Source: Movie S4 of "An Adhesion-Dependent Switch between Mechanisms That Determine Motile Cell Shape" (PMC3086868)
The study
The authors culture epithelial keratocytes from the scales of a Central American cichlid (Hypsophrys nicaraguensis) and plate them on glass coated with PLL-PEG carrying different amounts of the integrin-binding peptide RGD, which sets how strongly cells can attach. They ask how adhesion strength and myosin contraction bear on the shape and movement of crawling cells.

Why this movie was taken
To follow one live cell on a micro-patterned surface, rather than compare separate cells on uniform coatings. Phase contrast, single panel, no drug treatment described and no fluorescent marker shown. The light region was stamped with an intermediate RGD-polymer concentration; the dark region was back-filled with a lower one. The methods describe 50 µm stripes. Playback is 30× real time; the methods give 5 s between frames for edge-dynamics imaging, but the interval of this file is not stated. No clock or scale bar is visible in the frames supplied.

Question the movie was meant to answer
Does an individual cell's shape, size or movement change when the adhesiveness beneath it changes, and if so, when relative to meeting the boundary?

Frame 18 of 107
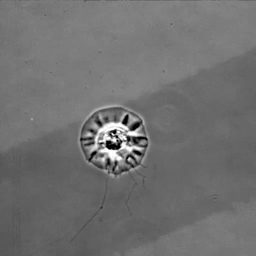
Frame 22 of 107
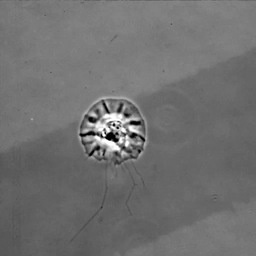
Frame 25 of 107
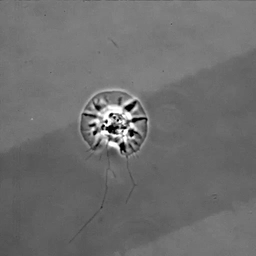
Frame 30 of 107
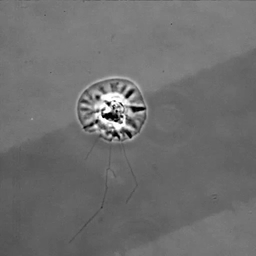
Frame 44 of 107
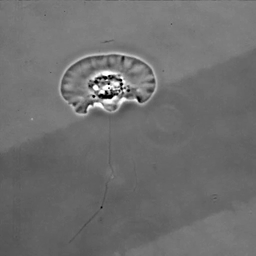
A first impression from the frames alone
Shape responds late: the front grips higher RGD well before the cell widens. Seen: the front overlaps higher RGD from about frame 18, yet the cell stays nearly round through frames 30-31 with about half of it across. Clear widening begins around frames 33-34 and runs to about frame 44. A purely local edge response should have widened the leading sector at once. Inference: the fan may need a threshold fraction of gripped lamella, the cell body or rear to cross, or time for adhesions to mature.

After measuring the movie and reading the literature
Crawling cell widens late on stickier ground
In the one crossing filmed, a round crawling fish cell broadened about a minute after its front touched a stickier surface; part of that wait may simply be the time its widest parts take to arrive, but a cell-wide trigger is not ruled out.

One cell, crossing once, is all the evidence there is, and the tests that would decide its mechanism cannot be made on these files: more cells crossing at other angles, and images of adhesions or actin flow. Edge speeds independent of the widening were not tried.

What is seen is clear. The front reaches stickier ground at frame 17-18, but width does not rise until frame 29.75 (29-30.5), with 42-48% of the footprint across. At 5 s per frame, which Fig 3A supports, that is about a minute. Area falls after contact and recovers from about frame 31. The later widening, 39% in 16 frames, exceeds fluctuations in one cell on uniform low adhesion (-10 to +12%).

The reader inferred that a purely local edge response should have widened the leading sector at once. For whole-cell width that does not follow: width is set by the flanks, which arrive later than the tip. In 2 of 2 flanks, outward movement began within about two frames of crossing: left crosses at 26-27 and moves at 27.5, right reaches the line at 31-32 and moves at about 33. For edge facing the same way in frames 26-31, the left, on light ground, advanced 1.28 px/frame and the right, on dark, 0.03. An outline model with an instant local switch already delays widening to frame 26.5.

Several measurements oppose this. The model begins widening at 18-19% crossed, at half the observed rate, with the front too slow and flank onsets wrong by 2 to 13 frames. Its speeds come from the cell's own widening. A cell-wide switch at 20% fits width better, though it makes both flanks start together. Flanks twice moved outward on dark ground. The left-right difference shrinks when measured from the cell body, and the same-frame local effect is small. The front cap itself widened 4-5 frames after full immersion, which is the kind of delay the reader proposed. I therefore put local timing at 0.45 and a threshold at 0.25. Waiting for the rear is unlikely: widening starts with it about 35 px behind.

The source paper plots this. Fig 3D shows area falling past leading-edge contact and rising about 35 s later; Fig 3E shows a minimum at contact, a slow creep, then a steep rise. The text calls both increases immediate. The lag is thus in print as a curve, unremarked. What is left is flank timing in a single cell: a real but ordinary lag, partly geometric, cause untested.

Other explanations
1. Threshold fraction of gripped lamella (cell-wide switch). 0.25. FOR: a 20% switch gives the best width fit (rmse 1.7-1.9 px, slope about 1.9); regression thresholds at 0.4-0.5 are level with local (AIC -215 to -216 against -213). AGAINST: it predicts simultaneous flank onsets (28.75 and 29.00), whereas lab-frame onsets are 27.5 and 33.25; relative to the cell body the gap shrinks to about 4 frames and intervals overlap in one of two body estimates. The model (20%) and regression (40-50%) thresholds disagree.

2. Adhesion maturation delay. 0.15. FOR: about 3 unexplained frames of lag and late widening of the fully immersed front cap. AGAINST: best local lag for flank speed is zero. Depth lags of 4-8 px match onset (27.75-31.25) but give even lower slopes.

3. Cell body or rear must cross first. 0.05. AGAINST for the rear: widening starts with it about 35 px behind the line. The cell body sits near the line at frame 30, so a body trigger is not separately excluded.

4. Spontaneous shape change coinciding with the crossing. 0.10. FOR: 1 cell, already changing shape before contact (aspect ratio 1.5 to 1.05). AGAINST: +39% exceeds S2 fluctuations, but S2 is one other cell.

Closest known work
Nearest: PMC3086868 (source; passages and Fig 3 opened). Same cell, same area and aspect-ratio curves. Left as new: only the flank-by-flank timing in this one cell and the remark that "immediately" hides a roughly 60 s lag in width.
PMC3669322 (passages opened): phase-field model with an adhesiveness step and stripes; there the cell bounces off low adhesion. No flank timing in the passages read.
PMC5039689 (passages opened): a keratocyte crossing a soft-to-stiff boundary with aspect ratio plotted; rigidity, not ligand density. Its figure was not viewed.
PMC2535565 (abstract only): nascent adhesions trigger a fast-to-slow actin flow transition; a plausible local mechanism, not a boundary test.

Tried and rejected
- Difference-mask segmentation was inflated by halo and debris; replaced by ray tracing.
- Flank position relative to the contour centroid was not used because the bulge shifts that centroid; two cell-body estimates were used instead and weakened the left-right asymmetry.
- Regression could not separate local, crossed-fraction and threshold predictors (AIC -213, -214, about -215).
- The outline model did not settle it either: local fits the flanks better, the 20% global switch fits width better.
- Edge position beside the boundary in frames 45-107 does not bear on onset timing.
- S5 as a repeat: aspect ratio 1.15 to 1.86, but the cell is turning and crosses obliquely.

